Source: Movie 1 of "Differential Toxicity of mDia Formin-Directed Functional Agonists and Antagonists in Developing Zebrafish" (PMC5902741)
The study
The authors place 2-day-old zebrafish embryos in medium containing small molecules or peptides that inhibit (SMIFH2) or activate (IMM01, IMM02, PEG-DAD) mDia formins, which are regulators of actin and microtubules, and score the embryos' development, heart and circulation.

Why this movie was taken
It is the untreated reference in a set of six that also covers vehicle (DMSO) and 0.1, 1, 5 and 10 µM SMIFH2. A live, tricaine-anaesthetised embryo, 48 h post-fertilization, is filmed for 10 s (150 frames; printed clock 12:31:39 to 12:31:49 PM). Single greyscale transmitted-light view, with no fluorescent marker visible; the strain filmed is not stated. The field shows the cardinal vein near the yolk sac extension and the urogenital opening; the legend says anterior to the yolk extension, the main text says flow was assessed posterior to it. Scale bar 100 µm.

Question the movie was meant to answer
What does vascular flow in this region look like in an embryo given no treatment?

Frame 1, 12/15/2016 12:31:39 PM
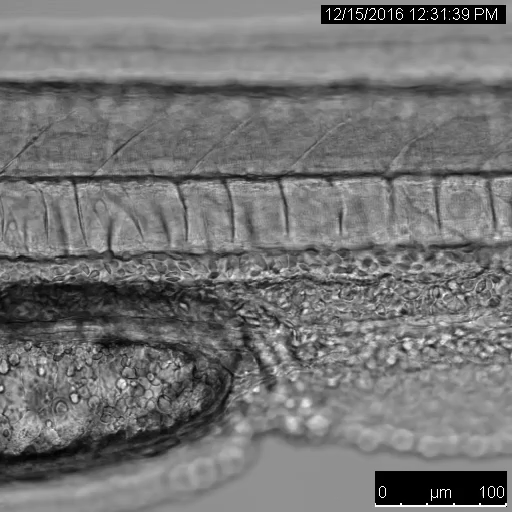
This is the trunk–tail junction of a two-day zebrafish embryo, with the head toward the tapered yolk extension's far end and the tail beyond the urogenital region. Large vacuolated cells stiffen the notochord, their borders crossing it as thin partitions, and oblique myosepta divide the muscle segments above.

Beneath the notochord run the axial vessels. In embryos of this age, the heart drives blood tailward through the dorsal aorta in pulses, and the cardinal vein ventral to it returns blood toward the heart more smoothly. The cells carried are mostly nucleated erythrocytes of the primitive wave. Flow therefore reports on heartbeat, open endothelial tubes and circulating cells together. Formins build actin filaments and stabilise microtubules, so disturbing them could affect any of these; this untreated embryo sets the baseline for the inhibitor series.

The aorta appears open and populated, with oval cell outlines crowding the channel directly under the notochord. The vein is probably the deeper, ventral band of refractile cells behind the yolk extension, which seems to bend up around the extension's blunt end into the dark tissue above it. Between the two lies a zone of crisp, irregular outlines, probably resident tissue and small plexus channels. One frame cannot show whether blood is moving, or which way.

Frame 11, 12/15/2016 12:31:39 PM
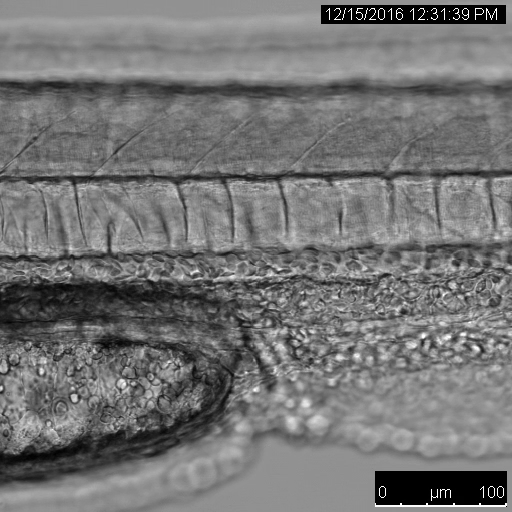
Blood is moving in this embryo, and its two main vessels carry it in opposite directions. Erythrocytes in the aorta stream tailward, at first too fast to match, then slow from about 230 to about 80 µm/s over roughly a quarter of a second before speeding up again. That is the arterial wave of one ventricular ejection running down and the next arriving; the flow slows but does not stop.

The deeper band behind the yolk extension carries refractile cells headward, falling from about 300 to 170 µm/s over the same phase. Its direction and its milder pulse identify it as the venous return from the tail.

One erythrocyte leaves the aortic roof and climbs the notochord's flank at about 65 µm/s while the aorta slows, then jumps some 16 µm in a single fifteenth of a second as the aorta surges. This is an intersegmental artery with an open lumen, and its flow follows the arterial pulse. Most of the crisp outlines between aorta and vein stay put, as do muscle and notochord, so these shifts come from circulation, not body movement.

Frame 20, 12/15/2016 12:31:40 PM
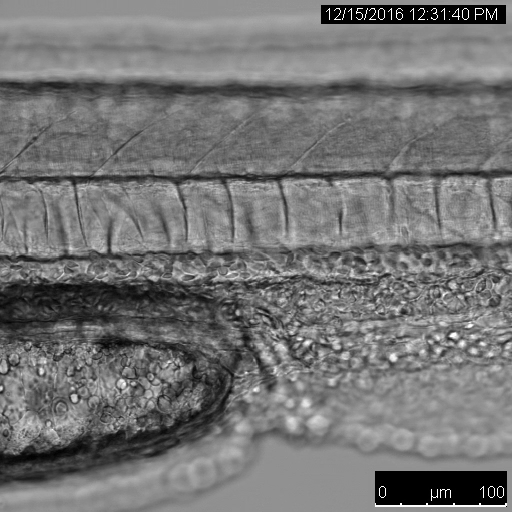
The trunk circulation runs through nearly one heartbeat, about 0.6 s, and its side branches are loaded and emptied in step with it. The erythrocyte already in the branch behind the yolk extension shoots past the notochord's dorsal edge and on between the muscle segments, so that lumen is open well beyond the notochord. A second erythrocyte then bulges at the aortic roof, wedges in the mouth while the aorta slows, and rises only about a cell length. Its slow, deformed passage probably reflects a lumen barely wider than the cell, with little pressure behind it late in the beat. Over the yolk extension another erythrocyte climbs a second branch from near the roof to well above the notochord.

The venous band carries cells headward throughout, falling from about 350 to 170 µm/s. Its slowest moment trails the aorta's by roughly a tenth of a second, so a damped arterial pulse still reaches the vein. Most cells clustered between the two streams stay in place, but a few shift slowly, so this zone may hold narrow, low-flow channels.

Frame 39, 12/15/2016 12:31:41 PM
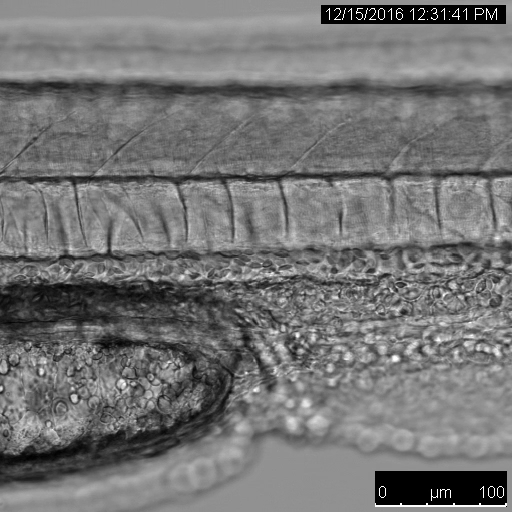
The embryo passes through nearly two heartbeats, and its intersegmental branch behind the yolk extension sends erythrocytes dorsally. Two cells climb the notochord's flank in file at the start and cross its dorsal edge into the muscle level. A third enters behind them, creeps up about 20 µm as the aorta slows, then covers roughly 35 µm in a fifth of a second once the aorta surges, and it too passes between the muscle segments. The flank is then empty. Onward passage in jumps, each following an arterial surge, shows a through-vessel with tight resistance rather than a blind or refluxing sprout.

The aorta keeps flowing tailward and the venous band headward. Just below the aorta, a dark, spindle-shaped cell appears at the upper edge of the clustered cells and settles there, while another cell, partly out of focus, creeps headward through the cluster at about 35 µm/s. The cluster therefore includes slow channels as well as resting cells. In other zebrafish embryos, the tissue between caudal artery and vein is a venous plexus where blood progenitors lodge, which would fit slow cells here, though their identity is unproven.

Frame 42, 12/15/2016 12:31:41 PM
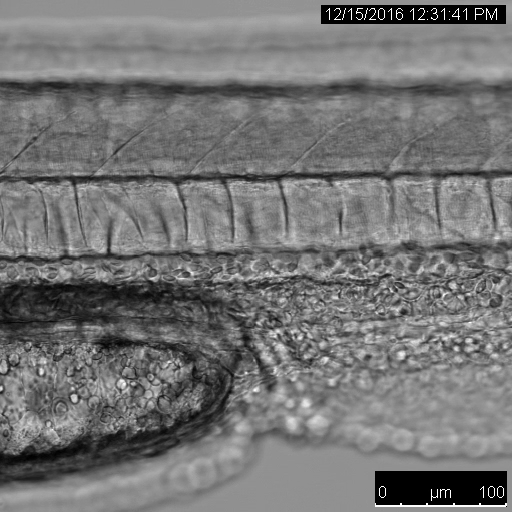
The heart drives a fresh ejection through both main streams during this fifth of a second. Erythrocytes in the aorta, which had just been slow, are now rearranged too much between successive views to match one by one. If each moves at least a cell length in about a fifteenth of a second, they travel at roughly 0.15 mm/s or more, a minimum rather than a measured speed. The headward stream in the venous band speeds up too, from about 180 to 330 µm/s, a little behind the aorta, so the pulse is passed on to the return side.

At the end of the interval, dark cells crowd against the aortic roof and bulge slightly into the notochord's lower border. This may be another erythrocyte at the mouth of the intersegmental artery, though none has yet climbed the flank. The spindle-shaped cell below the aorta stays in its place but begins to tilt while blood streams past just above, so it is probably lodged loosely in a sheltered pocket or narrow channel.

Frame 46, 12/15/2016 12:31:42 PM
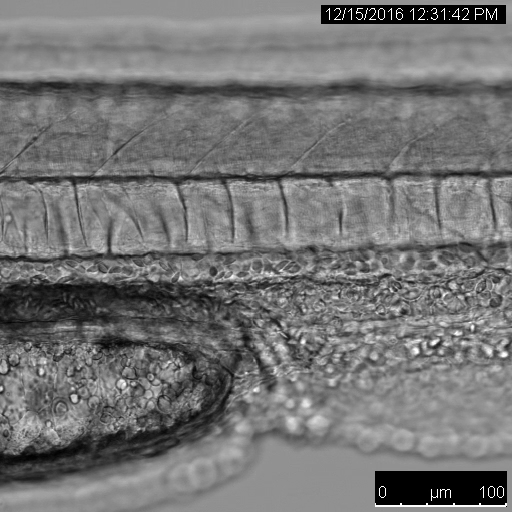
The embryo's arterial surge runs down over this quarter second. Aortic erythrocytes become easier to match as they slow, from about 340 to 180 µm/s, all moving tailward, and the headward venous stream eases from about 355 to 245 µm/s. Both vessels slow together because the pressure behind them falls between ejections.

The dark cells pressed against the aortic roof are swept off almost at once and none climbs the notochord's flank, so the suspected entry into the intersegmental artery is not borne out. They were probably erythrocytes riding along the vessel's upper wall.

The venous path is continuous: cells move headward through the deep band, turn up around the extension's blunt end and run on through the dark tissue above it, where the cardinal vein lies. Below the aorta, the spindle-shaped cell finishes turning and settles obliquely against its neighbour, and another dark cell appears behind it at the cluster's upper edge. These cells probably shuffle through a narrow side channel rather than belonging to fixed tissue, although most of the cluster keeps its place.

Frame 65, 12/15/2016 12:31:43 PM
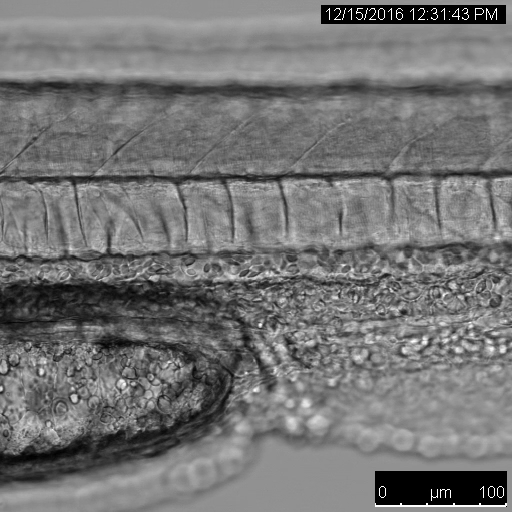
The embryo's circulation cycles steadily through about two heartbeats. Twice, roughly 0.7 s apart, the aortic erythrocytes slow to about 80–90 µm/s and then surge beyond matching, while the vein carries cells headward at about 155–340 µm/s. This rhythmic supply and return is the baseline wanted here.

The branches share it unequally. Behind the yolk extension the intersegmental artery carries no cell into its mouth throughout. Over the extension, at least four erythrocytes enter the neighbouring artery and climb the notochord's flank in close file. Most go on between the muscle segments, then turn headward along the dorsal edge of the muscle. One segment toward the head, other cells descend the flank toward the axial vessels. This is the full side circuit: up an artery, along the dorsal longitudinal anastomotic vessel and down an intersegmental vein, as described in older larvae (PMC5747476).

Most clustered cells beneath the aorta, including a dark rounded one toward the tail, keep their positions. They are either resident or held where flow is very weak; their identity remains open.

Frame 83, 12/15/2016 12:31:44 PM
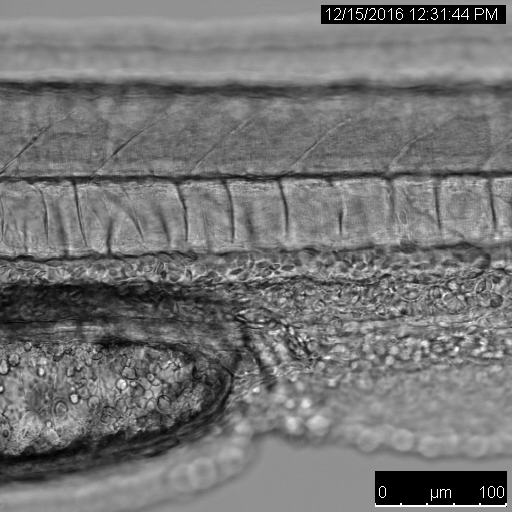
The embryo's intersegmental branch behind the yolk extension opens to cells again and passes them right over the notochord. One erythrocyte bulges through the aortic roof and climbs about 35 µm in a third of a second, roughly 100 µm/s, then crosses the notochord's dorsal edge. A second waits low in the mouth while the aorta slows, and when the aorta surges it rises some 35 µm in about 0.14 s and follows. The clear oval standing over 20 µm above the roof at the end is a third cell, with a fourth dark one at the mouth. Cells thus go up in succession, slowly late in each beat and fast just after ejection, through a narrow but open lumen.

Elongated erythrocytes line the curve around the extension's blunt end, where the headward venous stream, about 155–330 µm/s through the cycle, turns up into the cardinal vein. Within the cluster below the aorta, a few refractile cells begin to creep headward while most stay put. Muscle and notochord hold still, so these changes reflect circulation.

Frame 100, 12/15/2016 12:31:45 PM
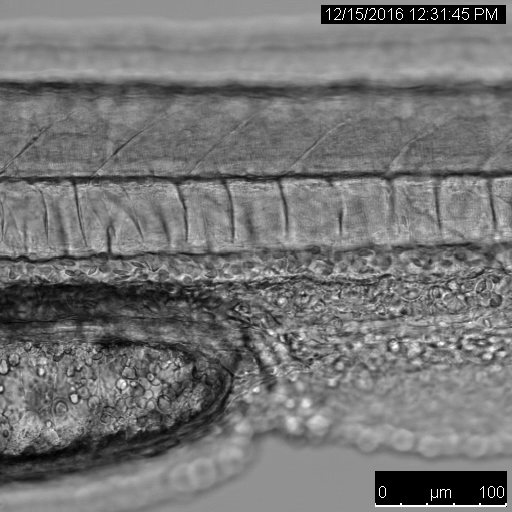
The embryo feeds two intersegmental arteries over about a beat and a half, and each new heartbeat clears what has gathered in their mouths. Behind the yolk extension, three erythrocytes climb the notochord's flank one after another and cross its dorsal edge; the last waits in the mouth while the aorta slows and leaves with the next surge. Above the muscle, cells from this branch turn tailward, and one segment farther tailward others descend, so its outflow returns through a neighbouring vein. The flank is then bare for a few tenths of a second before another cell bulges in, wedges, and rises about 10 µm as the aorta surges again. Over the yolk extension, where cells have also been climbing, another is lifted off the roof in the same surge. One arterial pulse therefore pushes waiting cells into both branches.

The aorta runs tailward and the vein headward, with the vein's slowest phase just after the aorta's. In the cluster between them, refractile cells creep headward at roughly 60 µm/s and gather beside the venous bend, so part of this zone probably drains into the vein; most other cells stay put.

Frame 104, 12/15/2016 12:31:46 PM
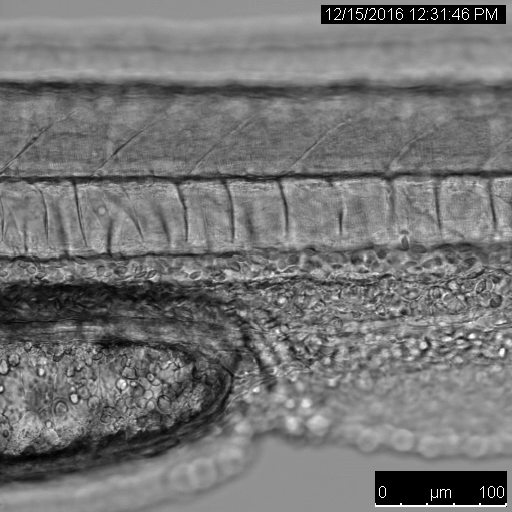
The embryo's new arterial surge drives erythrocytes rapidly up both intersegmental arteries. Over the yolk extension, one cell crosses the upper half of the notochord's flank and its dorsal edge at roughly 200 µm/s. A second enters behind it and ends about 30 µm above the aortic roof, having risen some 25 µm in about 0.14 s. Behind the extension, the narrow oval climbs as fast, passing the dorsal edge into the muscle level, which is why the lower flank briefly empties. Both branches thus run at several times the speed seen late in a beat.

A bulge then forms at the aortic roof behind the extension, and within about a fifteenth of a second a dark, upright oval stands in the mouth with another small outline just above. Its upright shape suggests it is fitting into a narrow lumen. Both branches therefore take new cells in this one beat, within about a tenth of a second, which supports a shared pulse; which cell enters probably still depends on what passes each mouth.

Venous cells run headward at close to their fastest, over 300 µm/s, while most of the cluster between the streams stays put.

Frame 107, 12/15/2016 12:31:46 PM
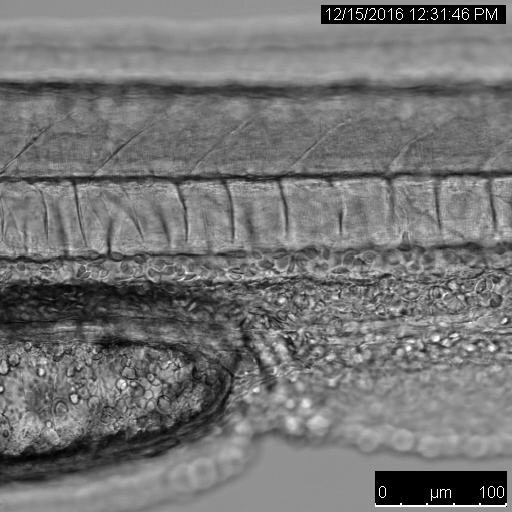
The embryo's arterial pressure wave runs down, and both intersegmental arteries slow with it. Aortic erythrocytes drop from about 200 to 110 µm/s over this fifth of a second. Over the yolk extension, a rounded outline climbs about another 14 µm, roughly 70 µm/s and far below the speed of the surge just before, and nears the notochord's dorsal edge. It drifts slightly headward toward the point where a myosepta line meets that edge, as an intersegmental artery following a segment boundary would. Another cell is already entering beneath it.

Behind the extension, the leading cell first advances around 10–15 µm, stretching into a narrow loop and then a faint pair of lines, but moves little at the end. The cell behind it barely rises and tapers into a cone at the branch mouth. Both shapes probably reflect deformation in a tight lumen; with the driving pressure falling, resistance at the mouth is enough to hold a cell there.

The vein still carries cells headward at about 230–265 µm/s, and most of the cluster between the streams remains in place.

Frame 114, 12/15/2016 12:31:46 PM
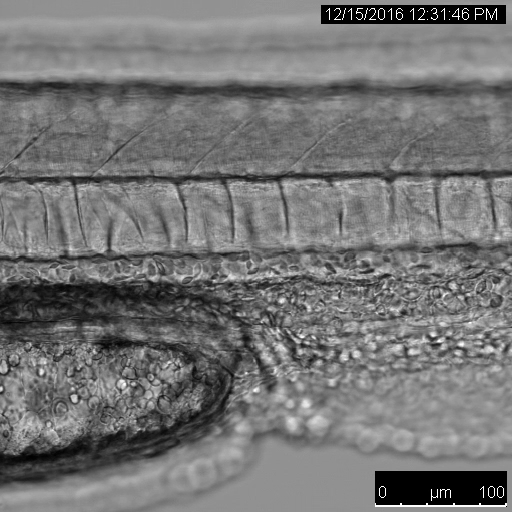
The stalled intersegmental branch behind the yolk extension now clears its cells dorsally with the next heartbeat, so the hold-up at its mouth was a pause rather than a blockage. For roughly the first tenth of a second, the tapered erythrocyte stays wedged just above the aortic roof while the aorta passes its slowest phase, about 80 µm/s. The aorta then surges beyond matching, the mouth empties, and narrow outlines appear at mid-flank and higher. A slender oval soon lies beside a notochord partition near the dorsal edge, and then the flank is bare. The wedged cell rose 30–40 µm in roughly 0.2 s. The timing makes the pressure pulse the likely push, with deformation letting the cell through.

Over the extension, the leading outline crosses the notochord's dorsal edge and others follow it. Farther headward, a small oval at the base of a myoseptum is a cell on its way down a third branch, probably an intersegmental vein.

Venous cells slow and then speed up with the same beat, moving headward. One faint cell creeps headward through the cluster at around 30 µm/s; most of the rest stays put.

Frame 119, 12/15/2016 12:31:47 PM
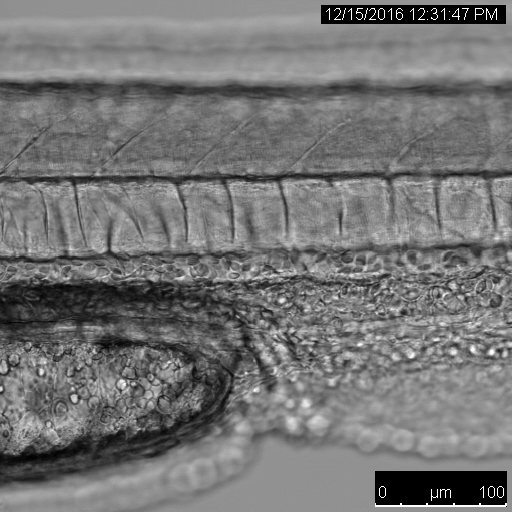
The embryo moves from ejection toward the slow end of a heartbeat, and its arterial side branches take in no new cells. Aortic erythrocytes become matchable as they fall from about 180 to 80 µm/s tailward, with a new rise just beginning at the end, while the vein eases from about 245 to 155 µm/s headward. The notochord's lower flank behind the yolk extension stays bare. A few erythrocyte outlines gather against the aortic roof late in the interval, but none climbs. With plenty of cells streaming past, a shortage in the aorta is an unlikely reason; more probably, low pressure late in the beat leaves too little push to squeeze a cell through a narrow mouth.

Cells already inside keep moving. Over the extension, erythrocytes climb in a row at the level of the muscle, and behind it one lingers just above the notochord's dorsal edge. Farther headward, the small oval at the base of a myoseptum descends along the notochord's flank, which confirms a third branch and marks it as a return vessel, probably an intersegmental vein.

Most of the cluster between the streams, including the dark rounded cell, holds its place.

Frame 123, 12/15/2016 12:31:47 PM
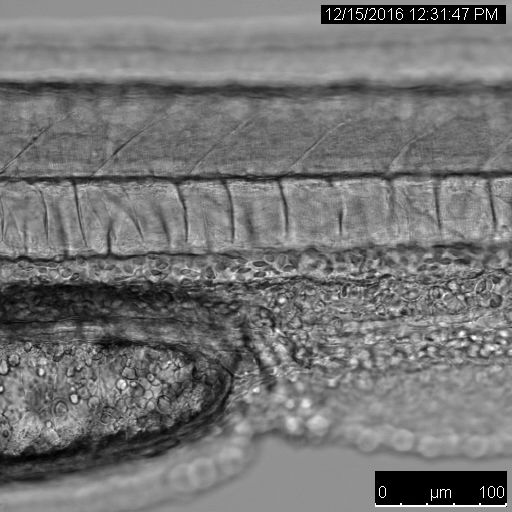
The embryo's next heartbeat reopens its quiet intersegmental branches to cells. With the aorta surging beyond matching, a faint bulge forms at the aortic roof behind the yolk extension, and a fifteenth of a second later a clear upright oval stands about 15 µm above it. If bulge and oval are one cell, it rose roughly 10 µm in that step, some 150 µm/s. By the end only faint lines remain where it stood, because the cell has gone on to about mid-flank, another 15–20 µm, at some 250 µm/s. It is moving dorsally, not slipping back, and the preceding lull was not a closed lumen.

Over the yolk extension, another erythrocyte lifts off the aortic roof within about a fifteenth of a second of that entry. Both arteries again admit cells on the same pulse, which favours arterial pressure over chance as the trigger.

Venous cells, running headward through the deep band and around the extension's blunt end, accelerate from about 170 µm/s to over 300 µm/s. The cluster between the streams mostly stays put, including its narrow dark cell.

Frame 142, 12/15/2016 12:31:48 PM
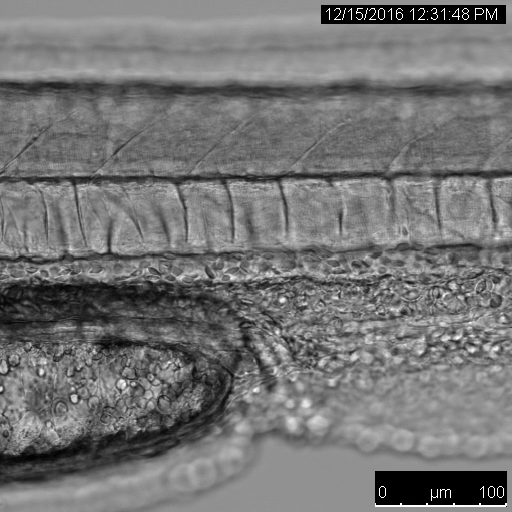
The embryo runs through nearly two more heartbeats, and the branch behind the yolk extension takes erythrocytes singly, with gaps between them. The cell already inside climbs past the notochord's dorsal edge. A second wedges upright in the mouth, tapering onto the lower flank while the aorta slows; with the next surge it covers about 40 µm in a fifth of a second, reaches the dorsal edge and continues between the muscle segments. The flank is then bare through the following slow phase, cells at the roof being swept by without entering, until another surge brings a narrow oval to roughly 12 µm above the roof. Every cell that enters goes dorsally. The mouth probably holds a cell when pressure is low and releases it at ejection. In other larvae, a cell inside such an artery also briefly discourages the next from entering (PMC5747476), which may add to the spacing.

Aortic slow phases about 0.7 s apart mark the beats. Venous cells move headward and up around the extension's blunt end with the same rhythm. Most of the cluster between the streams holds its place, dark rounded cell included.

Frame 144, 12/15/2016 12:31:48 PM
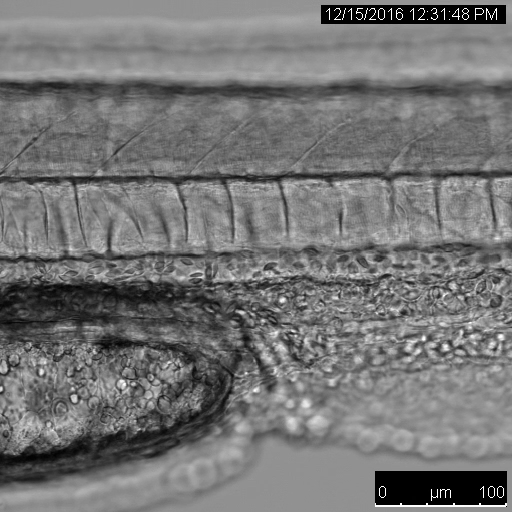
The embryo carries an erythrocyte onward up the intersegmental branch behind the yolk extension, so this entry leads to dorsal passage rather than slipping back. Over about two fifteenths of a second, the narrow oval above the aortic roof climbs roughly 11 µm, then only about 5–6 µm. It ends near mid-flank, slightly headward of its start, as a slender outline. If it is one cell throughout, its speed fell from about 170 to 85 µm/s. The aorta is slowing as well: its erythrocytes move too far to match in the first step but can tentatively be followed in the second, at roughly 200–300 µm/s tailward. A falling pressure pulse therefore probably explains much of the cell's slowing, though a tighter stretch of lumen could add to it. No cell has followed it into the mouth, again fitting entry one at a time.

Dark elongated erythrocytes become more distinct around the extension's blunt end, where the headward venous stream turns up into the cardinal vein. Most of the cluster between the streams stays put.

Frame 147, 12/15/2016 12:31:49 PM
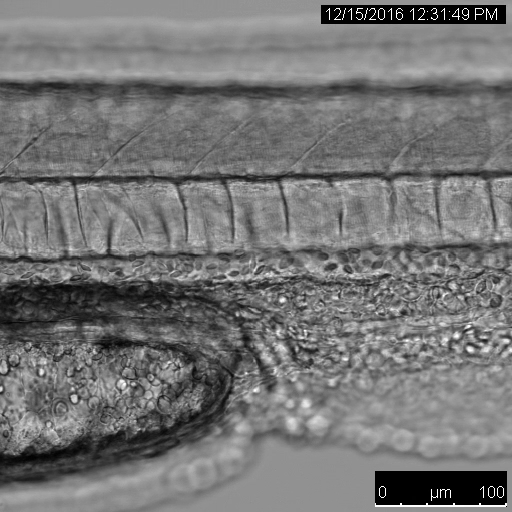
The embryo moves the same erythrocyte almost to the top of the notochord's flank, and the cell keeps losing speed as it goes. Over about a fifth of a second its slender outline rises from mid-flank and drifts headward, ending as a narrow oval against a notochord partition just below the point where a myoseptum meets the dorsal edge. That is roughly 13 µm at about 60 µm/s, down from about 85 and 170 earlier, and it again fits an artery that follows the segment boundary. No cell enters the mouth behind it.

The aorta slows in parallel: its erythrocytes can now be matched at every step and fall from about 180 to 110 µm/s tailward. The falling arterial pressure between beats therefore probably accounts for the branch's slowing, though a tight lumen could add to it.

The venous stream slows too, from about 290 to 220 µm/s headward, and its refractile cells are sparser near the extension by the end. Most of the cluster between the streams stays put.

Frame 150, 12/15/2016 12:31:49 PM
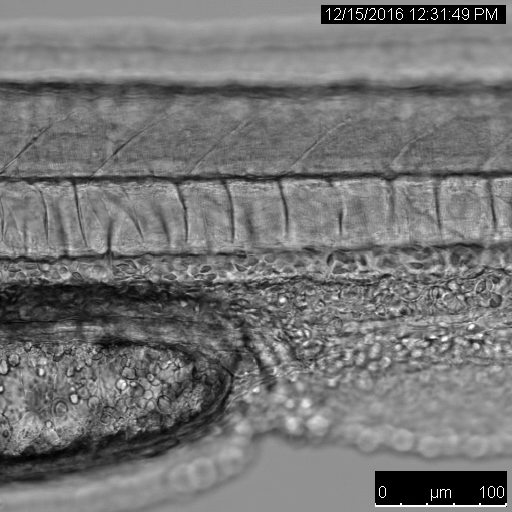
The embryo ends the clip as its circulation picks up again with the next heartbeat. In the first fifteenth of a second the aortic erythrocytes drift tailward at only about 80 µm/s, in the next they reach roughly 200 µm/s, and after that they are rearranged too far to follow. A slow step, a rise and complete replacement are the end of diastole giving way to a new ejection.

The erythrocyte high in the intersegmental branch hardly advances during the slow step, then crosses the notochord's dorsal edge as the aorta surges, probably onward between the muscle segments; no cell has followed it into the mouth.

The vein is at its own slow point, about 180–210 µm/s, and still carries refractile cells headward toward the extension, refilling the sparse stretch there. Its smaller swing than the aorta's is what the intervening small vessels would leave of the arterial pulse.

Most of the cluster between the streams stays put. This untreated embryo thus shows sustained, pulsatile flow tailward in the aorta and headward in the vein, with intermittent branch perfusion.

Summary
At the trunk–tail junction of this two-day embryo, the beating heart drives erythrocytes tailward through the dorsal aorta beneath the notochord. Blood returns headward in a deeper band that bends up around the yolk extension's blunt end into the cardinal vein above it. Fifteen aortic slow phases between 12:31:39 and 12:31:49, about 0.68 s apart, give a heart rate near 88 beats per minute. Aortic cells slow to about 65–90 µm/s late in each beat and then surge too fast to match. Venous cells move headward at about 150–350 µm/s, pulsing with the same rhythm roughly a tenth of a second later.

Intersegmental arteries took cells intermittently. Cells often wedged in the branch mouth while the aorta slowed and were launched dorsally as it surged, crossing the notochord to the muscle level. From there cells ran along the dorsal edge of the muscle and descended a neighbouring vessel, completing a side circuit. The branch behind the extension took no cells for about 2.7 s, from :41 to :43, while its neighbour over the extension was soon busy. Most cells clustered between the main streams stayed put, but some crept headward at about 25–60 µm/s. Muscle and notochord held still.

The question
Without treatment, this region shows sustained, rhythmic, cell-rich flow: tailward in the aorta, headward in the vein, with intermittent supply to narrow branches. The movie answers the question well for this embryo. Venous flow, the study's main interest, is continuous and headward in every beat, and can be followed less clearly through the dark tissue above the yolk extension. Peak aortic speed cannot be read, because cells move too far between frames during ejection. The heart rate is low for this age (142 per minute at 48 h and 28 °C in PMC8589177); temperature or anaesthesia could explain it, but neither is reported by the frames. The DMSO embryo of this set shows similar opposed flow at about 95 beats per minute. One embryo still cannot show normal variation or any inhibitor effect.

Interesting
First, erythrocytes enter the intersegmental arteries mostly singly, deform at the mouth and are released by the arterial pulse. The timing is clear; lumen width and cell stiffness as limits are a guess. In older larvae, cells in these tight vessels raise resistance and briefly discourage further entry (PMC5747476). If stiffness depends on formin-built actin, branch perfusion might fail before axial flow. High-speed imaging of labelled endothelium and erythrocytes with graded SMIFH2 would test it, with a second way of blocking formins because SMIFH2 also inhibits myosins (PMC8121067).

Second, the vein remains pulsatile, with a lag of about a tenth of a second. The pulse could travel through the caudal vessel loop or the short plexus channels; the movie does not say which. Filming farther tailward at higher speed would show where it is damped.

Third, some cells between the streams creep headward, and a few gather beside the venous bend, while others, including a dark rounded one near the tail, barely move. The slow ones are probably erythrocytes in narrow venous plexus channels; the still ones could be blood progenitors, macrophages or lodged erythrocytes. Reporters for cd41, mpeg1 and gata1, with an endothelial marker, would identify them.

